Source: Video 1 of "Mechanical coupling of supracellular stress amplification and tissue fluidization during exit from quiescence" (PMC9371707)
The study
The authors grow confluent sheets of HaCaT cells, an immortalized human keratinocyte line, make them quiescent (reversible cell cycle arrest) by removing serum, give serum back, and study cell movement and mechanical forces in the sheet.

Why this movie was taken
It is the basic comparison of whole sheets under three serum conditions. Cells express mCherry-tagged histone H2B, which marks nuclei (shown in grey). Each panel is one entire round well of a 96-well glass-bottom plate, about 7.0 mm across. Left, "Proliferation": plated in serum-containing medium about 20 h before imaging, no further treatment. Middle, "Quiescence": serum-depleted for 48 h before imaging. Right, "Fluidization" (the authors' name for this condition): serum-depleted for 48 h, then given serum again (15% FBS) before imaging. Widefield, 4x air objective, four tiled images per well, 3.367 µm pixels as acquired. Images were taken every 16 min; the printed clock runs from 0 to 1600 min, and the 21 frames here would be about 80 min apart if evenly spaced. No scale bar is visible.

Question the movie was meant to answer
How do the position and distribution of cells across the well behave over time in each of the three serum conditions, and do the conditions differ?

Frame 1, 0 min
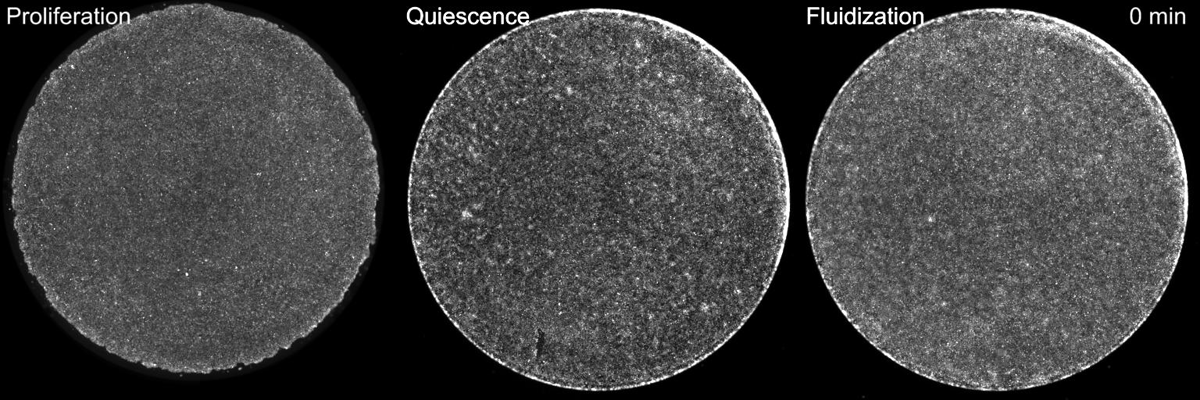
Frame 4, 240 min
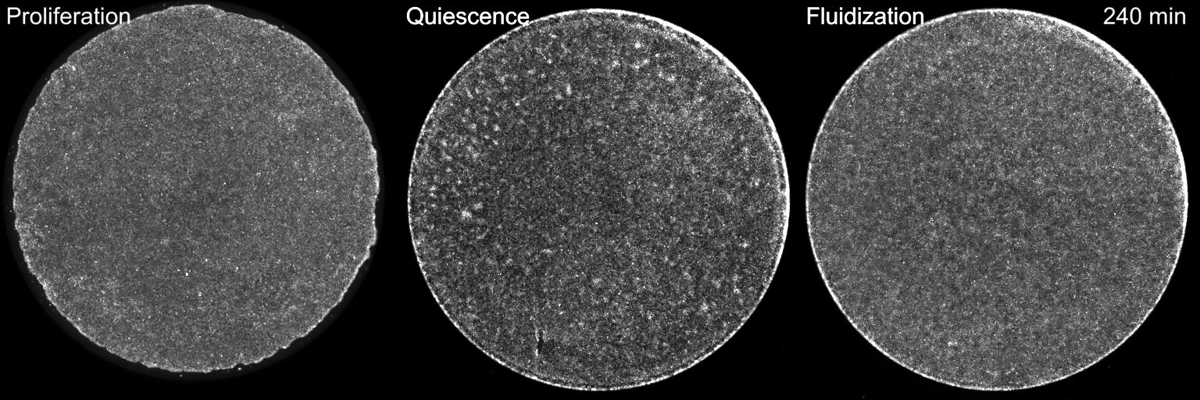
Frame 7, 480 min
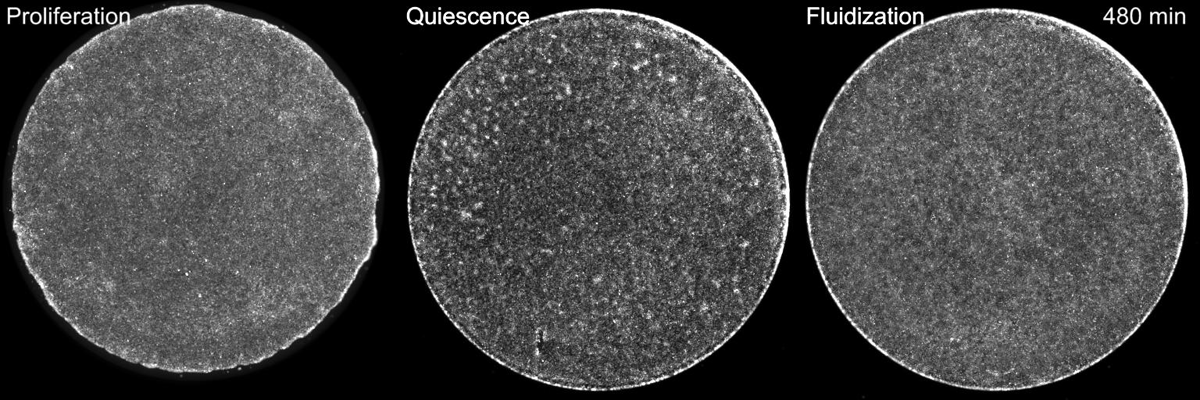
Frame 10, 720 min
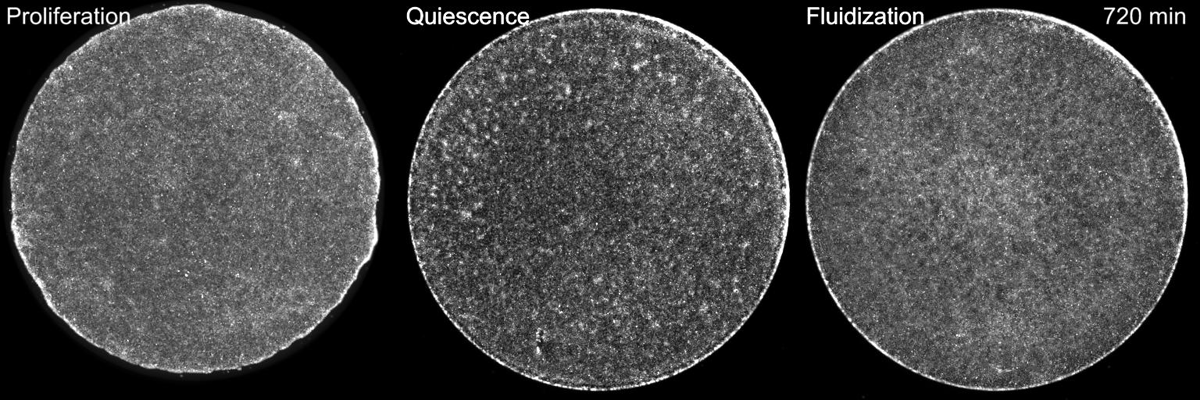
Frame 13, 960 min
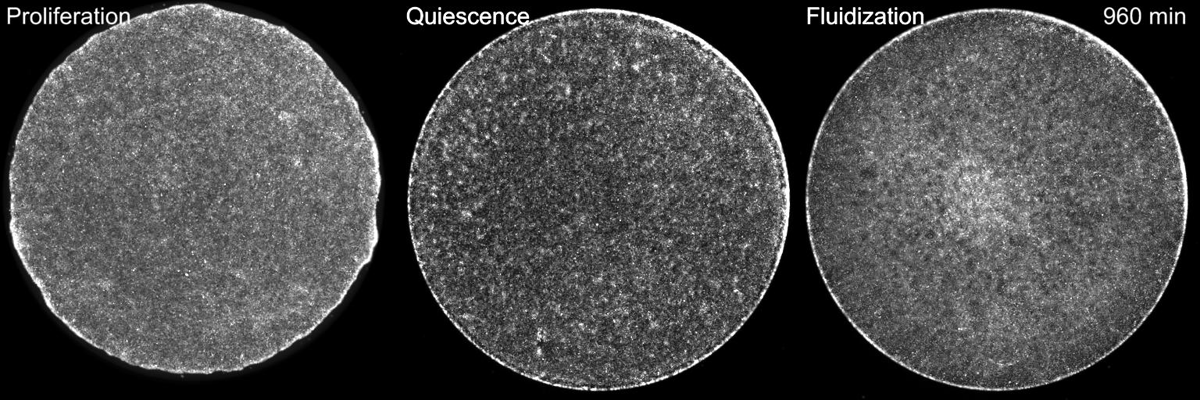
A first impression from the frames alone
Inward flow starts in the interior and recruits cells outward, with no free edge or gap as a trigger. Seen: at 240-320 min cells about 1 mm from the convergence point already move at about 12 µm/h while cells near the wall barely move. By 400-480 min most of the sheet moves inward at about 25-30 µm/h. Known: in wounded epithelia, motion usually starts at a free edge and spreads back into the tissue, with followers moving toward the edge. Here there is no visible gap, the motion spreads outward, and recruited cells move opposite to the spreading. Inference: each cell may polarise toward the neighbour that pulls away from it, so a small contracting or converging region could recruit the whole well. Serum reaches all cells together, so a graded delay in the serum response is less likely, but a later release of more crowded outer cells could give the same order.

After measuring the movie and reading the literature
Where inward skin-cell flow starts differs between wells
In one well of human skin cells given serum again, inward flow appears first about 1 mm from the centre in five of eight sectors and reaches the wall about two hours later, but it starts in several patches, and in the one other well that could be checked the order is reversed, so starting in the interior is not a general rule.

When quiescent keratinocytes get serum back, the whole sheet ends up flowing to the middle of the well. The first reader saw the flow begin inside the sheet and spread to the wall, which would be odd because migration waves usually start at a free edge.

What cannot be tested here comes first. Nothing was cut or blocked, frames are 80 min apart, and only two wells, this one and Video S2, show radius and onset together. The proposed neighbour-pull mechanism is therefore untested.

The early motion is really there. In the re-fed well cells 0.5-1.4 mm from the centre move inward at 12-14 µm/h from 240 min, when median speed beyond 1.8 mm is about 4 or less; from 480 min most of the sheet moves at 28-35. Half-maximum onset is about 290 min at 1 mm and 420 min near the wall. Artificial shifts are recovered in the outer sheet and the quiescent well is still.

A tidy outward wave is not supported. Onset runs inside-out in five of eight sectors, is flat in two and reversed in one. At 320 min the outer left moves at 19-24 µm/h and the outer right at 4-10, so left against right matters as much as inside against outside. A plain speed threshold gives almost no gradient from 1.5 to 2.5 mm. Flow converges on six to eight separate foci up to 320 min and three at 640, though that count has no quiescent control.

Video S2 speaks directly against generality: arrows appear in the outer ring near 300 min and at the centre near 595 min, in eight of eight sectors. The same final flow thus formed by the opposite route, so outward recruitment from the centre is not necessary. It could still contribute in the main well, where the strongest early sink is near the centre. Crowding does not explain both wells: dense regions were not clearly later here and were earlier in Video S2. Uneven serum delivery cannot be excluded.

The best reading, by inference, is local onset in patches that merge until one sink is left. The laboratory's 2024 paper describes such coarsening in the same kind of well and says order consistently spreads from edges to centre. It measures direction, not speed, after longer starvation, so this well is a possible exception, not a proven one. The source paper averages onset over eight wells and plots a graded onset in one small field.

What is left is modest: one well of each route. Full-rate maps of all eight wells would show which is usual.

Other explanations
1) Central contraction recruits outward by neighbour pull (the reader): about 0.10. For: early ring, strong central sink, 5 of 8 sectors. Against: SM2 reversed in 8 of 8 sectors with the same final flow; one sector reversed and two flat here; several foci. The direct tests (cutting a ring, blocking junctions) cannot be run here; SM2 shows only that it is not necessary, not that it is absent in this well.
2) Wall-guided edge-to-centre ordering: about 0.12. For: SM2; 2024 paper; SM8. Against: right side and top of the main well.
3) Graded delay from crowding: about 0.08. For: the bright upper-right crescent is the latest region. Against: onset vs intensity rho 0.14 in main; -0.55 in SM2 (dense earlier). Intensity is a proxy.
4) Uneven serum or temperature across the well: about 0.07. For: left-right asymmetry. No test possible.
5) Measurement or display artefact: about 0.03. Against: checks in checks. SM2 is read from drawn arrows only, which may hide small speeds.

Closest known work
PMC11023523 (opened), nearest: same laboratory, 7 mm HaCaT wells leaving quiescence, no wound, many +1/-1 velocity defects that annihilate, one central defect left, order 'consistently propagated from the edges to the center'. Same: edge-free start, merging patches, central sink. Differs: it measures directional order, not speed onset, after 3 days without serum rather than 48 h, so the conflict with the main well is suggestive, not like for like. Its figures and movies were not viewed.
PMC6131553 (opened by keyword): serum-activated migration throughout a confluent HaCaT sheet without wound edges; radial order not found in the passages read.
PMC9371707 (source, opened).
PMC4109844, PMC7235313 (abstracts only): motility waves from a free edge into the bulk.
Left as new: only that speed onset ran mostly interior to wall in one well and wall to centre in another.

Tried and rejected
Single point-source front: rejected by sectors and foci. Density as the timer: opposite signs in the two wells. SM2 as the same well flipped or rotated: best density correlation 0.46, probably from the shared radial trend, and flow at 400 min differs; unlikely, not fully excluded. Choice of centre: the early 1 mm ring survives well centre and late convergence point; the outer gradient vanishes around the early sink. Front speed of about 0.9 mm/h withdrawn as a claim: 80 min sampling and an almost flat 1.5-2.5 mm zone. Earlier wording that the outer left starts before the interior is narrowed to one sector (135-180 deg). First PIV ran out of time for this well, a second returned nothing; replaced in a check.

